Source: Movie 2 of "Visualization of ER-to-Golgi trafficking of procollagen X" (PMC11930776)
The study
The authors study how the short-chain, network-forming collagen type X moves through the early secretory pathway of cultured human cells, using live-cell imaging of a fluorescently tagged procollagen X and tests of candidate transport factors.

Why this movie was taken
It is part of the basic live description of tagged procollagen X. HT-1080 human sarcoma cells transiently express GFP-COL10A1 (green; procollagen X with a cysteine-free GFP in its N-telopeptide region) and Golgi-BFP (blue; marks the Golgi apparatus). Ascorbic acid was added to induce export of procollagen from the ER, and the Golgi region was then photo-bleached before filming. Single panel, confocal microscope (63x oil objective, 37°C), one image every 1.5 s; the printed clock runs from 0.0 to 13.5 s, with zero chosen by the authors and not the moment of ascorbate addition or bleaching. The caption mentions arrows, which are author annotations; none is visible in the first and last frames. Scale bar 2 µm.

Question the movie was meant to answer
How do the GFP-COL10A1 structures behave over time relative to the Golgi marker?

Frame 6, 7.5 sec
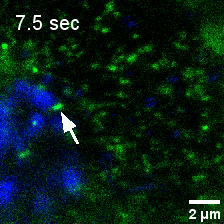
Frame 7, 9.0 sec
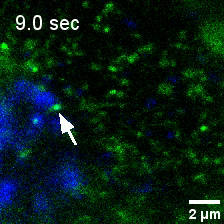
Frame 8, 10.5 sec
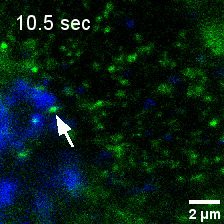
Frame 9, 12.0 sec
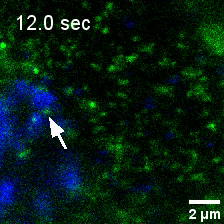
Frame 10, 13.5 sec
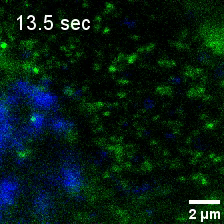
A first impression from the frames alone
Cargo seems to disperse on a different Golgi element from the one first contacted. In the frames, the carrier sits at the tip of the large element, moves into the gap by 12.0 s while losing about half its GFP, and is gone as a body at 13.5 s. By then diffuse GFP over the gap-facing side of the neighbour is about 34 units, against 21 at 10.5 s and about 17 before arrival. The large element shows no such rise. Inference: first contact may be tethering, followed by a short transfer along the Golgi rim to a competent acceptor cisterna. A carrier slipping out of focus is the main alternative. The author arrow also covers a third Golgi element during the docked period, so a transient rise there could be missed.

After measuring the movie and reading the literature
Collagen carrier blurs out beside a Golgi element
In the one event filmed, a collagen X carrier pauses at one piece of the Golgi, then dims while sliding on for about 0.5-1 µm and ends as a faint blur between two Golgi pieces, but a single focal plane and a single final frame cannot show whether it unloaded into the second piece or slid out of focus.

What would settle this finding, a z-stack, Golgi sub-compartment markers, later frames and more carriers, does not exist here. The claim rests on 1 carrier of 1 and one final frame.

A GFP-procollagen X carrier reaches the tip of a Golgi-BFP element (E1) by frame 6 and stays near it through frame 8. It moves into the gap by frame 9 and has no compact body in frame 10. Its signal roughly halves between frames 8 and 9. GFP beside the neighbour (E2) rises as reported, from 15-24 to 33 and then 41, and none of 1,470 other Golgi disc-frames shows such a rise. The pixel observation is real.

Its location is weaker than claimed. The gap and the area left of E2 hold most of the final excess; E2's upper rim has the highest density and lower E2 gains nothing. The patch is centred about 0.4 µm from E2's BFP centre, on the carrier's own continuing path. Part of the frame-9 rise is the carrier overlapping the ROI. Local GFP falls to half of the docked value, and dimming began before the gap.

The patch is about twice as wide as the carrier. Either spreading into a rim or slipping out of focus could give that. A defocus model at 1 AU pinhole matches frame 9 but predicts a much dimmer frame-10 patch than is seen; at 2-4 AU defocus fits, and the pinhole is not stated in the Methods read. A control search for other vanishing spots was uninformative. I lean slightly to focus exit (45%) over spreading (40%), with transfer into E2 at 15%.

The 'resident' punctum does not support a more competent E2. It is mobile, reaches E2 by frame 3, and keeps steady compact GFP there for about 10 s.

None of five other movies has Golgi-BFP. In two the carrier ends faint or diffuse, but none gave a comparable broad patch.

The paper uses this movie only to confirm motion toward the Golgi. I opened Figs 1-4; Suppl. Fig. 3 was unavailable. Collagen X inside the Golgi is already described as diffuse or punctate and rim-associated (PMC6294550), and procollagen IV vesicles merging with the Golgi were filmed in the same system (PMC10511052). Opening at an element other than the one first touched would be new, but it is not shown.

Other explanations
(1) FOCUS EXIT, about 45% (leading). For: dimming begins before contact; smooth accelerating path; local GFP about halves; the open-pinhole model fits. Against: width stable in frames 6-9; patch volume (3,900-8,000) not below the frame-9 volume (4,599); disfavoured at 1 AU. A global focus shift is unlikely: the spot at (34,69) is stable in 9 of 10 fits.
(2) SPREADING in a rim, an unlabelled membrane or an E1-E2 bridge, about 40%. For: width doubles when the body vanishes, volume is comparable to frame 9. Against: half the docked signal is missing; path continues; one frame.
(3) TRANSFER INTO E2 (first reader), about 15%. For: highest excess density on E2's upper rim. Against: most excess lies off E2 and its centre is above E2; lower E2 gains nothing; the punctum on E2 keeps compact, steady GFP from frame 3 to 10, no sign of a specially competent acceptor (1 punctum only).
(4) NOISE, under 2%: 0 of 1,470 Golgi disc-frames.
(5) MOVING OR BRIGHTENING PUNCTUM, about 5% as a contributor (included in none of the above): masked and nearly stationary in frames 7-10.
(6) BLEACHING OR DISPLAY, under 5%: mean green 28.5-30.8.
(7) E3: no gain in frame 10 (29.0 against 26-31); under the arrow in frames 6-9 it is untestable.

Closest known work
NEAREST, opened: PMC6294550 (passages). RUSH GFP-collagen X in transit through nocodazole Golgi mini-stacks appears 'either diffuse or punctate', and collagen X partitions to the cisternal rim. Same: cargo, both forms, rim location. Differs: intra-Golgi transit, not arrival of one carrier; no first contact followed by relocation.
PMC10511052 (passages opened): after Golgi bleaching, procollagen IV vesicles merge with the Golgi; same cell line, method and marker; elements not resolved.
PMC8999060 (passages opened): kiss-and-run versus maturation inside the Golgi; no such event in the passages read.
PMC7390636 (opened, keyword search empty): Rab1-dependent ER-to-Golgi carriers, known from the abstract only.
PMC5267433, PMC9849145 (not opened, abstracts): golgins capture carriers before fusion.
Left as new: only the idea that a carrier opens at a different element from the one first touched, which is not shown here. Searches returned no paper on it.

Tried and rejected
Rejected: noise; stage drift; bleaching or display change. Punctum leakage as the main cause: masked and fitted separately, small contribution not excluded.
Failed against the first reader's claim: conservation of GFP from carrier to E2.
Uninformative: a search for bright spots vanishing elsewhere in the movie as a focus-exit control flagged 11 of 153 spot-frames, 1 near BFP. Several of these are the marked carrier's own long steps, another is the E2 punctum's one-frame peak dip, and none is a clean isolated exit; it also missed the target event because the E2 punctum is within its search radius. It is not used as evidence.
Defocus model: first run failed to fit, rerun worked; Gaussian fits beyond about 0.8 µm are unreliable, pinhole and aberrations unknown.
Failed single fits: edge spot, spot (34,69) in frame 7, broad blob (70,132). Automated arrow-tip fits in other movies picked a neighbouring body in Movie 1 frames 3-4 and are unreliable in Movies 5 and 6.

